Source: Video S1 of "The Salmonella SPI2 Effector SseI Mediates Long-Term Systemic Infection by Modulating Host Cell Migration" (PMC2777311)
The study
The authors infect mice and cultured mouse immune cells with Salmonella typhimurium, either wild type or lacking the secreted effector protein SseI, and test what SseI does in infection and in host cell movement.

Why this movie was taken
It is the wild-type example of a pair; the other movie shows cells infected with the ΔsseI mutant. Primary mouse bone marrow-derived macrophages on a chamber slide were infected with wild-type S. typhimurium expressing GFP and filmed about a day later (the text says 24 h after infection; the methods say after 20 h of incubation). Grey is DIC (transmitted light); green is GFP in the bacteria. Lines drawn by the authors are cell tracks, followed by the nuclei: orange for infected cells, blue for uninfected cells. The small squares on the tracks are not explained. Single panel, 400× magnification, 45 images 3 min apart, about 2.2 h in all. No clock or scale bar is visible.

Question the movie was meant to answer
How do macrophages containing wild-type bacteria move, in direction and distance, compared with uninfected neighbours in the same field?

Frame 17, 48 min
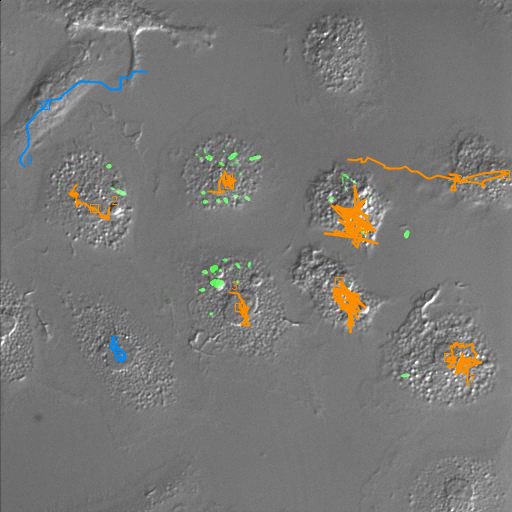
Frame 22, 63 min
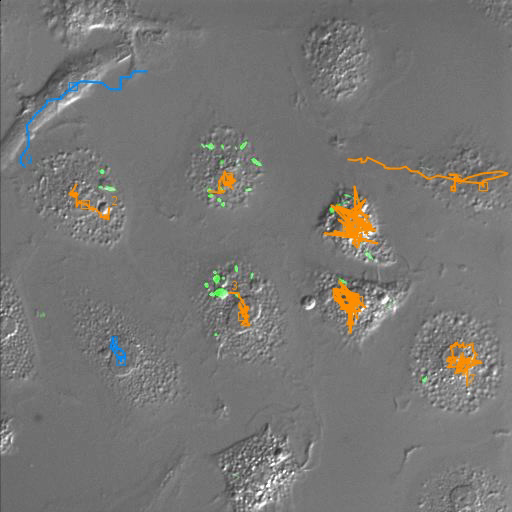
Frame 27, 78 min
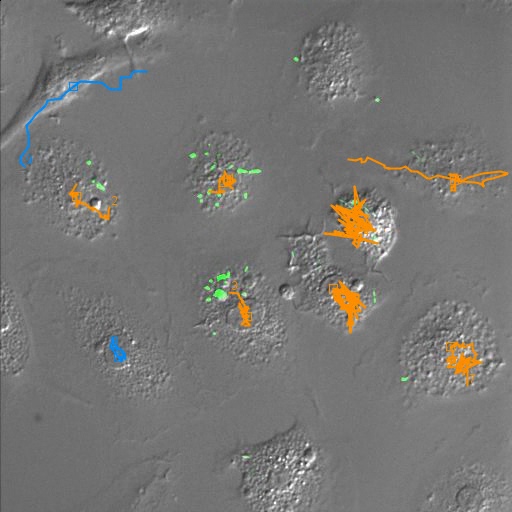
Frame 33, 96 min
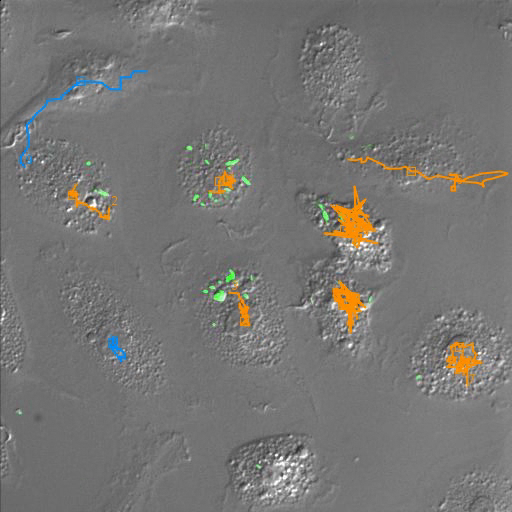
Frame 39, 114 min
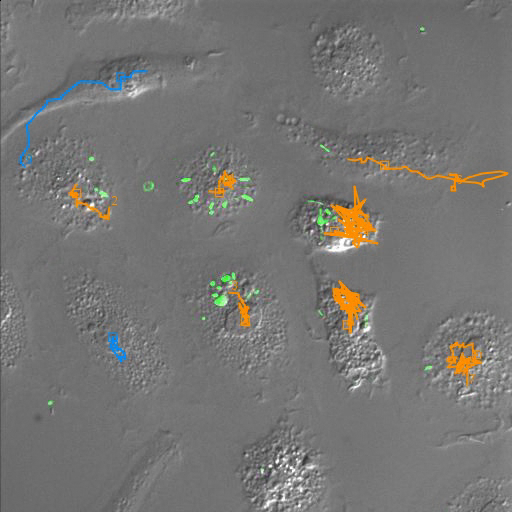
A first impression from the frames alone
Infected macrophage seesaws between two opposed protrusion sites. Seen: this cell extends a sheet away from cell 3 at 45 min, a lobe toward cell 3 at 48, and a sheet downward at 51. It extends lobes toward cell 3 at 66, 72 and 78 min and spreads the other way at 69 and 81. A lobe toward cell 3 at 126 min is followed by a sheet below at 129 and renewed spreading above at 132. From about 84 min the lower pole keeps a tail that sometimes widens into a sheet (108-114, 129) and sometimes thins (120-126). The same two or three sites are reused, which random ruffling would not predict. Inference: polarity flips between competing fronts, as in an unstable front-rear oscillator. The step is close to the 3 min sampling interval, so the real period may be shorter. The failure may lie in stabilising a front rather than in choosing sites, because the sites look remembered.

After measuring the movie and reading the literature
Infected macrophage rocks between a few fronts
In one film, 2 of 7 measured macrophages carrying wild-type Salmonella stayed in place and, for part of the time, pushed out one side and then another at nearly every 3-minute frame; whether the infection causes this was not tested.

What counts against the strong reading comes first. Over the whole film the target cell's site switching is no more frequent than in shuffled order, and its rhythm lies in a window chosen after looking. A 2-frame rhythm appears in only 2 of 7 measured wild-type-infected cells. The true period, the signalling mechanism and the role of SseI could not be tested.

What is seen is nonetheless real. The target macrophage stays put while it throws a lobe into the gap by cell 3, then a sheet right or below, then a lobe again, starting before the reader's first frame. Two sites dominate, upper left and down, with a third on the right. Upper left trades off against each of the others (r about -0.5), but down and right do not oppose each other. This is competition among two or three sites, not a clean two-pole seesaw. In frames 15-28 the cell reverses at nearly every frame, and the authors' nuclear markers, read separately, agree (lag 1 -0.51, lag 2 +0.51).

The first reader missed the clearer case. The lower-right infected macrophage moves its body up and down for 14 alternating steps, then settles. Its nuclear marker alternates more weakly. Dust and quiet neighbours stay put and the two rockers are out of step, which argues against a stage or frame-order fault. The upper tangled cell turns back often but has no 2-frame rhythm.

None of four cells measured in the mutant movie rocks (3 infected, 1 uninfected), but one outline was unstable. Two of 7 against 0 of 3 infected cells is no evidence for SseI, and heavily infected cells 1-3 do not rock. No comparably active uninfected cell was available.

Competing fronts remain the best description (0.6), although limited volume creates some opposition by itself: an uninfected cell gives -0.37 against the target's -0.47. Memory of sites is not supported, because protrusions avoid directions held by neighbours. An oscillator is plausible for the lower-right cell and unproven for the target. Six minutes is twice the sampling interval; two minutes would look the same.

The paper already plots turns above 90 degrees; the alternating protrusions were not found in what I read. Antiphase lamellipodia are known in melanoma cells and seesaws in branched cells on networks. What is left is a new setting in two cells, and a caution that turn counts at 3 min may score undersampled rocking. Filming at 5-10 s with matched crowding, in wild-type-infected, mutant-infected and uninfected cells, would decide.

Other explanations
1. Crowding sets the sites (0.6; compatible with the main reading). For: neighbour occupancy versus median radius r=-0.49, versus radius SD r=-0.62. Against: the empty 105-135 deg sector is little used, and gaps alone do not explain alternation. Weakens 'remembered sites'.
2. Irregular switching plus volume conservation, no oscillator (target 0.6, lower-right 0.15). For: shuffled-order result, post hoc window. Against: lag-2 p=0.002 in the target; lags -0.82/+0.79 in the lower-right cell.
3. Ordinary ruffling unrelated to infection (0.5). For: 5 of 7 WT-infected cells lack the rhythm, including heavily loaded c1-c3. Against: none of the 3 clearly or probably uninfected cells measured rocks, but these are far less active and one (top, untracked) has uncertain status.
4. Stage, focus or frame-order fault (0.03). Against: dust and quiet neighbours stay put; the rockers are not in phase.
5. Segmentation merging (0.05). It occurred (target frames 27, 41; below lower-right) and was corrected; hand-placed nuclear markers show the same rhythm, more weakly in the lower-right cell.

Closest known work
Nearest opened: PMC5436877 (keyword reading), melanoma cells on post arrays with persistent, random or oscillatory lamellipodia, two opposed lamellipodia out of phase, modelled by GTPase competition and matrix feedback. Same: antiphase protrusions. Differs: cell type, patterned substrate, no infection.
PMC12757058 (opened by keyword): seesaw oscillations between competing arms, seen in HUVECs and simulated for macrophage parameters; the study also filmed bone marrow-derived macrophages. Differs: hexagonal networks, no infection.
PMC6107295 (opened by keyword): SseI deamidates Gi, giving non-polarised activation and loss of directed migration; protrusion seesaw not found.
PMC3445477 (opened by keyword): SseI alleles and infected-cell migration; protrusion dynamics not found.
Abstract only: PMC7153896 (pole-to-pole motion on microlanes), PMC10150694 (competing fronts in neutrophil-like cells), PMC3310873 (alternating Dictyostelium pseudopods with memory). PMC4246331 could not be opened.
Left as new: only the setting, in 2 Salmonella-infected macrophages on an unpatterned slide, and the sampling caution for turn counts.

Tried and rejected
Ray-based radii from a fixed centre failed for target and upper cells, where rays ran into touching neighbours; they gave no target rhythm (-0.07/-0.01). They did show it in the lower-right cell (-0.27/+0.27). Replaced by watershed outlines. Drift by phase correlation failed on moving cells; dust used instead. Rejected: constant clock in the target; synchrony of the rockers (r=-0.10); strict two-pole geometry; a rhythm in the upper cell (lag 2 near zero); turn counts as a rocking test, since outline centroids of slow cells also give 23-29 turns. c3 had lag-1 p=0.0135 in a check but p=0.61 in a check. Video S2 lag-1 values were all positive in a check (0.26-0.59), but in a check two were about zero (-0.08, -0.01); lag 2 was also near zero there. S2 'left' has unstable area (CV 0.40), so its outline may mix cells; S2 'rt' was lost and not scored.

